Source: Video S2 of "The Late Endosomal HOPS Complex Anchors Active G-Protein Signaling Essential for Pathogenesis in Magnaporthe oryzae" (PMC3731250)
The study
The authors use live-cell imaging, pull-downs, inhibitors and mutants to ask where G-protein signaling components are in the cell while a germinating spore (conidium) senses a surface and begins to form its infection cell, the appressorium.

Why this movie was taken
It belongs to a set comparing Rgs1, a negative regulator of G-protein signaling, with markers of endosomal compartments. The strain is otherwise wild type and expresses Rgs1-mCherry (red) and GFP-Rab7 (green, late endosome marker). It is filmed at the hooking stage (about 4 h after inoculation), when a conidium has a germ tube whose tip is becoming the incipient appressorium. Panels: left, Rgs1-mCherry; middle, GFP-Rab7; right, merge, where overlap looks yellow to orange. Each frame is a maximum-intensity projection of a confocal stack. The clock in the merge runs from 0 to 75 s over 16 frames. The number at lower right is the Pearson's correlation coefficient for that time point, not a scale; the length of the bar beneath it is not stated.

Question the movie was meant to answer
How do the distributions of Rgs1 and Rab7 compare in the living cell, and how does this change over time?

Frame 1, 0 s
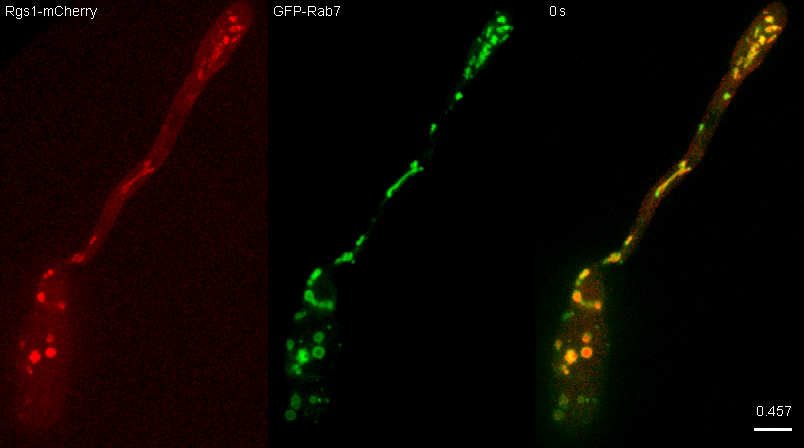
The rice blast fungus is building its infection cell: a conidium has sent out a germ tube whose slightly swollen tip is the incipient appressorium. Surface cues reach this tip through G proteins, whose active Gα subunits stimulate cAMP synthesis. Rgs1 speeds GTP hydrolysis on Gα and so shuts the signal down. Rab7 marks late endosomes and vacuole membranes, where cargo is sorted and delivered for degradation. The experiment asks whether Rgs1 resides on these compartments and stays with them as they move.

At the start, Rgs1 is already on much of the late endosomal system, but not all of it. Small, crowded Rab7 bodies fill the tip and most carry Rgs1. A long tubule midway down the germ tube carries both proteins, with Rgs1 weaker, while a few Rab7 puncta nearer the tip have little. In the conidium, Rab7 outlines round, vacuole-like compartments; Rgs1 appears to fill some of them, while those at the far end hold little. That filling could be Rgs1 taken into the lumen, or mCherry surviving its breakdown. Rgs1 also forms a diffuse, probably cytosolic pool without matching Rab7, which may help explain the moderate correlation of 0.457. Projection can superimpose separate organelles, so shared movement will be the stronger test.

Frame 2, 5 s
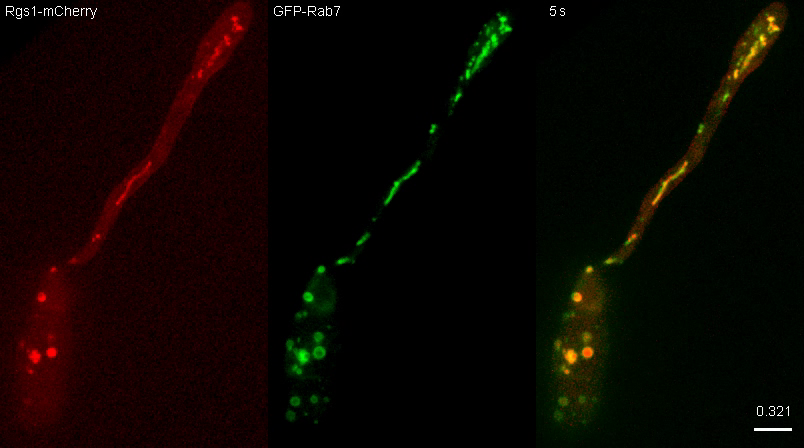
The Rgs1-bearing late endosomal network is remodelling within seconds, and the two proteins change together. The tubule midway down the germ tube loses its forked tipward end and reaches further toward the conidium. Rgs1, which already traced most of it, lengthens with Rab7 until both signals begin and end at the same places; this supports residence on the same organelle over chance superposition. Motors pulling the membrane along microtubules probably drive this stretching, though no track is visible here.

In the conidial cell next to the germ tube, the Rab7 strand joining two Rgs1-rich bodies has gone. One body remains in place, the other is no longer seen, and a faint Rab7 haze lies beside them. The strand may have retracted, fused or left the imaged volume. Deeper in the conidium the round vacuole-like compartments barely move, but the smaller Rgs1-filled one loses some Rgs1 signal while its Rab7 rim persists, perhaps as it begins to leave focus.

The correlation nevertheless falls to 0.321. No general separation of Rgs1 from Rab7 accounts for this: their overlap is unchanged in the conidium and only slightly lower in the germ tube, so the coefficient is a poor guide to shared residence here.

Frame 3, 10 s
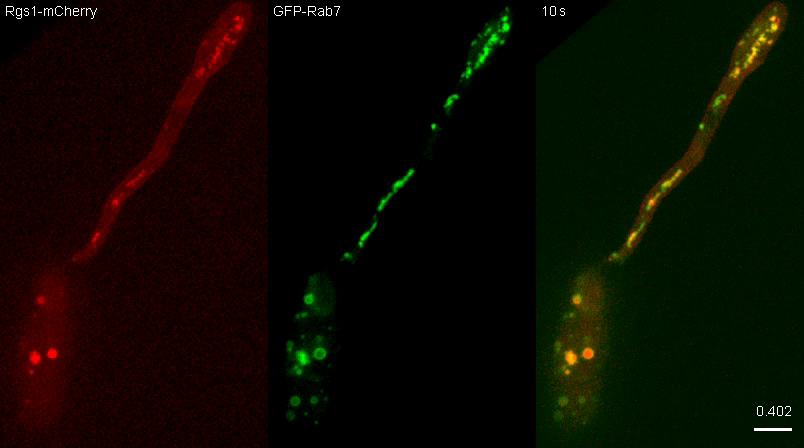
The late endosomal network keeps remodelling, and Rgs1 now looks unevenly distributed along it. Rab7 still traces the mid-germ-tube tubule, though it looks beaded. Rgs1, nearly continuous along it 5 s ago, is now a tipward streak plus a bright spot near the conidial end. Rgs1 may be gathering into subdomains, or the tubule may be breaking up; weak signal or a slight focus shift could also make the gaps.

Closer to the conidium, short Rab7 bodies have become a thin strand reaching toward the tubule, with Rgs1 concentrated at its conidial end. The strand could be growing toward fusion, but no join is resolved. Just behind the swollen tip, a Rab7 punctum has lengthened into a hooked tubule with little Rgs1, so late endosomes can reshape without much of it.

The small body at the conidium–germ tube junction disappears from both channels together, as expected of one organelle that moved, fused or left the volume. Correlation partly recovers to 0.402.

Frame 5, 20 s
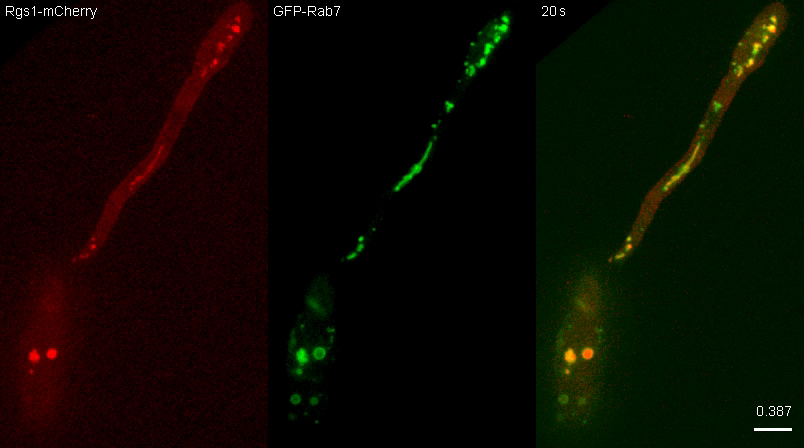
Rgs1 stays with the late endosomes as they divide, move and lengthen again. By 15 s the mid-germ-tube tubule has gathered into two compact bodies, both carrying Rgs1, so the unevenness at 10 s was probably the start of this break-up. By 20 s Rab7 and Rgs1 together trace one long tubule nearer the tip, with a gap where the conidial-side body lay. That body may have moved tipward and fused, or the tipward one may have stretched alone; 5 s sampling cannot tell.

The strand nearer the conidium did not join the tubule, as I had suggested it might; it broke into Rgs1-bearing puncta near the germ tube's base. Traffic therefore seems to run both ways, probably on opposing motors.

In the conidial cell beside the germ tube, the remaining Rgs1-rich body vanishes from both channels by 15 s, leaving a faint Rab7 streak. The diffuse Rgs1 pool has also dimmed by about a quarter in the conidium since 0 s but not in the germ tube, so the conidium is probably drifting out of the imaged volume and taking such bodies with it. Behind the tip, the hooked tubule compacts, still poor in Rgs1. Correlation slips only to 0.387: it reflects relative intensities and the diffuse Rgs1 pool, not shared movement.

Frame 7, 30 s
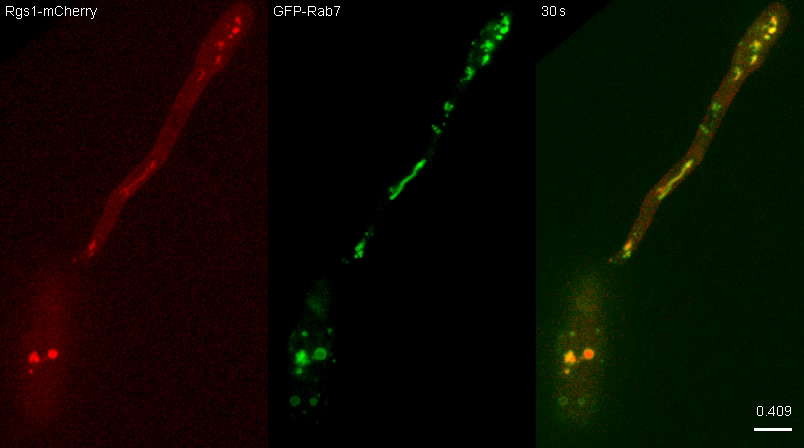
The late endosomal tubule reverses its earlier tipward shift and slides back toward the conidium, taking Rgs1 with it. By 25 s its tipward end has pulled back and its conidial end has advanced, leaving it slightly shorter. It then stays almost in place to 30 s but bends into a shallow wave that Rgs1 follows. Matching both the shift and the new shape strengthens the case that Rgs1 sits on this organelle. Opposing motors probably take turns dominating, with the bend perhaps reflecting lost tension.

Near the germ tube's base, Rab7 bodies draw into a tight cluster, mostly by moving tipward, and Rgs1 concentrates there. They may be tethering before fusion, but separate bodies remain. Behind the tip, the Rgs1-poor endosome briefly lengthens, then compacts, so its reshaping still does not depend on much Rgs1.

The conidium's vacuole-like compartments keep their unequal Rgs1 loads. Correlation changes little (0.387, 0.379, 0.409) despite this movement, consistent with stable partial association.

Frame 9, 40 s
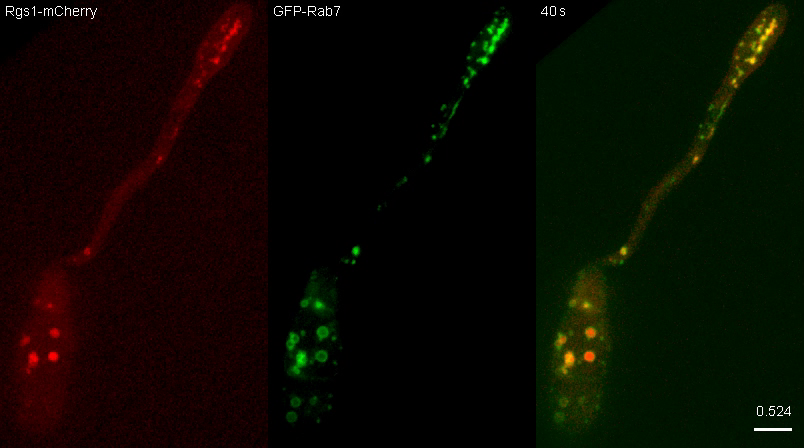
The endosomes in the germ tube keep reorganising, but much of the change at 40 s probably comes from a focus shift. Within 5 s diffuse Rgs1 dims by about a quarter along the germ tube and brightens by about a third in the conidium, where several round compartments come into view together in both channels. At least two lie close to compartments seen at 0 s that had since faded, so they were probably there throughout; vacuoles are unlikely to form that fast. Small bodies also return near where the Rgs1-rich pair lay beside the germ tube, so that loss too may have been from the imaged volume. One returning compartment has a Rab7 rim around an Rgs1-filled centre, like its neighbour, consistent with Rgs1 or surviving mCherry in the lumen.

In the germ tube, the long tubule first shortens and thickens by 35 s, with Rgs1 concentrated in its conidial half. By 40 s it is gone, leaving faint Rab7 fragments and an Rgs1-bearing punctum near its former tipward end; it may have broken up, moved or left focus. The basal cluster draws into a short rod, then a compact Rgs1-bearing body with small satellites, suggesting fusion or tight clustering.

Correlation rises from 0.381 to 0.524, probably because more Rgs1-loaded compartments are now sampled, not because Rgs1 was newly recruited.

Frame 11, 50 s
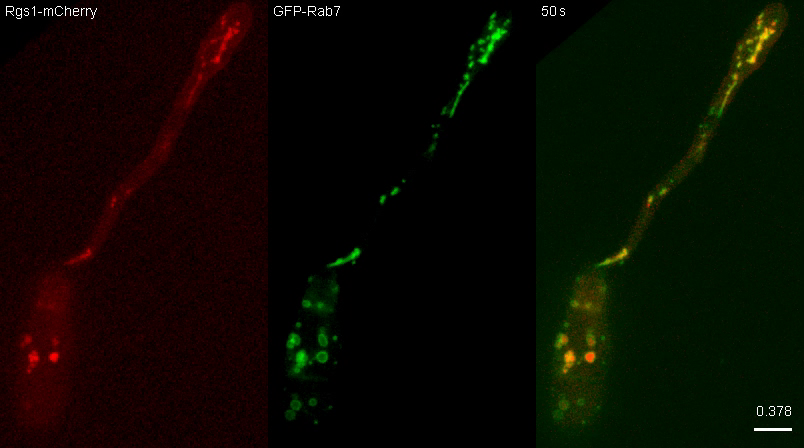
The late endosome at the germ tube's base stretches back toward the conidium and takes Rgs1 with it. The compact body lengthens slightly by 45 s, then within 5 s Rab7 and Rgs1 together trace a tubule reaching the conidium's neck. Its continuity favours fusion in the earlier cluster, although a small satellite remains; microtubule motors probably pull it out.

Behind the swollen tip, Rab7 fragments give way to a tubule running back from the crowded endosomes. Rgs1 faintly follows it, so this region is not always Rgs1-poor; the membrane may have come from the tip pool. Midway along, an Rgs1-bearing body brightens at 45 s, and by 50 s its Rgs1 sits slightly off Rab7, through subdomains or movement between exposures.

In the conidium, one Rgs1-filled compartment resolves at 45 s into two overlapping Rab7 rims with Rgs1 stretched across both. By 50 s the rim nearer the germ tube has faded, leaving an elongated one with a smaller, dimmer Rgs1 centre. The compartment may be dividing, or two stacked at different depths may be passing through focus; rapid Rgs1 loss is less likely because Rab7 fades with it. This dimming probably contributes to the correlation's fall to 0.467, then 0.378, even as germ-tube tubules carry both proteins.

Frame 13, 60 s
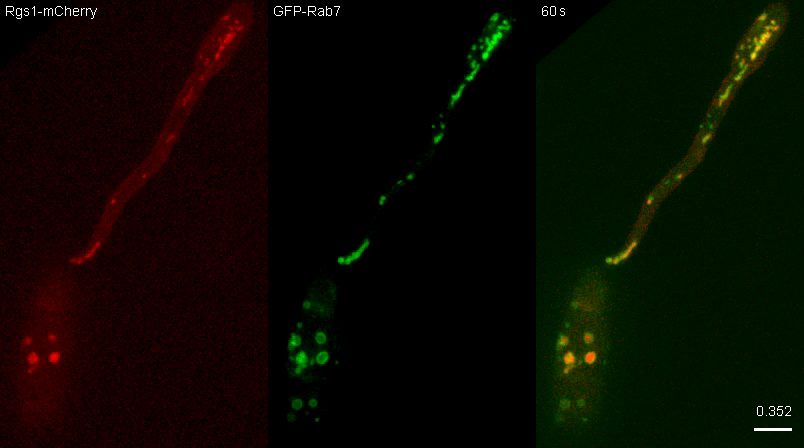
The basal late endosome reverses direction, and Rgs1 goes with it. By 55 s the Rab7 tubule has drawn back from the conidium's neck while its other end has advanced tipward. It then holds position to 60 s while its conidial end beads, with Rgs1 spots there and a streak along the rest. Opposing motors probably drove the reversal; the beads could be early fission or docked bodies.

Behind the tip, the tubule shortens toward the swelling, then gives way by 60 s to separate rods that carry some Rgs1, probably by fission. Midway, both Rab7 bodies round up at 55 s with Rgs1 centred on them, so the offset at 50 s more likely reflected movement than lasting subdomains. One then probably moves tipward with its Rgs1, leaving an Rgs1-poor fragment.

The elongated conidial compartment rounds up by 55 s around a small Rgs1 centre that brightens only slightly and stays well below its 40 s level. Rgs1 is therefore still inside, but whether some was lost, or part of the original compartment divided off or left focus, cannot be told. Correlation settles near 0.35, despite shared traffic.

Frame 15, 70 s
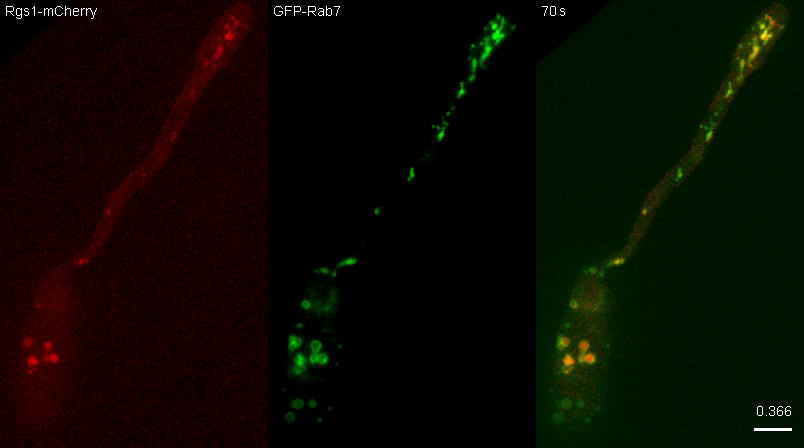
The basal late endosome contracts again, then stretches toward the conidium, and this time Rab7 membrane reaches the conidium's apex. By 65 s the beaded tubule has become a short rod with a dim tipward satellite, while a faint Rab7 body lies at the neck. By 70 s a tapering tubule curves into the neck, with Rab7 bodies just beyond it. Rgs1 stays on the germ-tube part but is weak on those bodies, so they may be an Rgs1-poor portion that split off, or conidial endosomes coming to meet it. A midway body also shifts toward the conidium with its Rgs1, while the endosome tipward of it now carries little.

In the conidium, two Rgs1-filled compartments come into contact by 65 s; by 70 s three rims form a cluster. Their persisting boundaries suggest docking rather than completed fusion. The third may be a neighbour pulled in, a product of division, or one revealed by focus. Correlation barely changes (0.352, 0.391, 0.366), despite this traffic.

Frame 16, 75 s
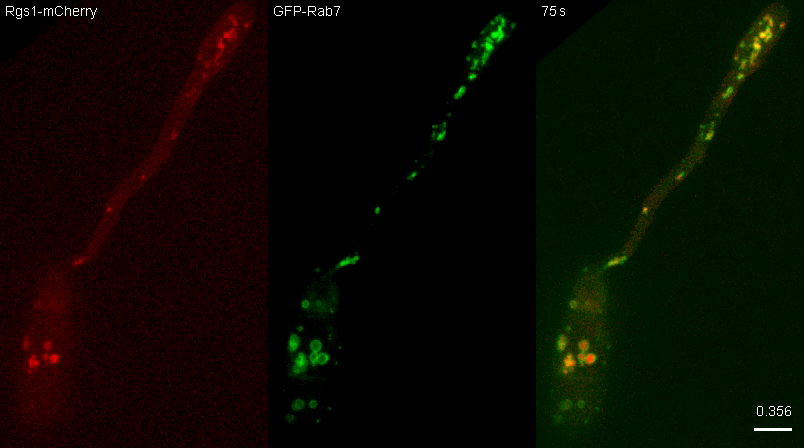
The basal late endosome does not pass into the conidium. The Rab7 bodies just inside the conidium's apex disappear within 5 s, leaving a faint punctum, while the tubule ends as a beaded rod in the germ tube with a dim tail toward the neck. Rgs1 streaks along the rod. The apical bodies may have been drawn into it, moved deeper or left focus.

Midway, the endosome I called Rgs1-poor at 70 s now has a clear Rgs1 spot at its conidial end, so its earlier weakness may have reflected movement, focus or local redistribution. The neighbour nearer the conidium stays put with its Rgs1.

In the conidium, the three clustered rims remain distinct, favouring docking over rapid fusion. Across the spore, several small Rab7 rims consolidate into one oval with Rgs1 elongated in it, through fusion or overlap.

Correlation ends at 0.356. Repeated shared movement supports Rgs1 on a subset of late endosomes, but cannot show whether it signals there or awaits degradation.

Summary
Surface cues activate G proteins at the germ-tube tip, raising cAMP to promote appressorium formation; Rgs1 limits this signal by speeding GTP hydrolysis on Gα. Rab7 marks late endosomes and vacuole membranes, which route cargo toward degradation. Throughout 0–75 s, crowded endosomes, many carrying Rgs1, fill the incipient appressorium. In the germ tube they stretch, break up, cluster and reverse direction within seconds, probably pulled by opposing motors. A midway tubule compacts into two Rgs1-bearing bodies by 15 s, is one long tubule at 20 s, slides toward the conidium by 25 s and is gone by 40 s. A basal cluster becomes a compact body at 40 s, reaches the conidium's neck at 50 s, withdraws by 55 s, stretches back at 70 s and ends as a short rod at 75 s. Conidial vacuole-like compartments move less, though three cluster by 70 s without visible fusion. The conidium fades from 0 to 35 s and sharpens at 40 s as the germ tube dims, so focus explains some losses and returns. In the companion movie of Rgs1 alone, taken every 0.6 s, tubules collapse in under 2 s, so organelle identities across 5 s gaps are uncertain.

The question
The movie answers partly. Rgs1 is on many Rab7 compartments, and the overlap persists while they move. The best evidence is shared change of shape and position: the midway tubule at 5–30 s and the basal one at 50–60 s. Fine-scale correlation in the germ tube averages 0.71 within a time point but 0.50 when one channel is taken 5 s apart and 0.22 at 25 s, as expected if the proteins travel together. Overlap is incomplete: Rgs1 also has a diffuse pool, some Rab7 bodies carry little of it (behind the tip at 10 s, distal conidium throughout), and in some conidial compartments it fills a Rab7 rim. The printed correlation varies from 0.321 to 0.524 without a steady trend, ending at 0.356; focus probably contributes, and how it was calculated is not stated. Later work also describes Rgs1, Rgs7, the Gα MagA and adenylate cyclase on late endosomes (PMC6405168). These frames cannot show whether Rgs1 signals there or awaits degradation.

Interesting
1. Rgs1 fills Rab7-rimmed conidial compartments (0, 40, 60 s). Rgs1 is cleaved in vivo, and its RGS core, tagged with mCherry and expressed alone, goes mainly to vacuoles (PMC3426613), so the filling may be a cleaved core; whole Rgs1 or free mCherry in the lumen is also possible. The pattern is clear; its cause is uncertain. Test with Rgs1 carrying different tags at its two ends, immunoblots for fragments and free mCherry, and ESCRT or vacuolar-protease mutants.

2. Compartments at the conidium's far end keep Rab7 rims but little Rgs1. Conidial cells may differ in Rgs1 supply or in vacuole age; in fresh conidia full-length Rgs1 was seen only in the terminal cell (PMC3426613). The difference is consistent, and the rims are often sharp, so depth alone is an unlikely cause. Test by marking septa and a general vacuole lumen dye, then photoconverting tagged Rgs1 to follow its delivery.

3. Rgs1 sometimes concentrates at one end of a Rab7 body (10 s; midway at 75 s). It could mark a sorting domain that precedes fission, but movement between exposures could mimic this; confidence is low. Retromer is recruited to endosomes by this fungus's Ypt7 (PMC7814966), so it is a candidate. Test with simultaneous two-channel imaging at subsecond intervals, adding retromer markers, with microtubule disruption to ask whether tubule stretching separates the domains.

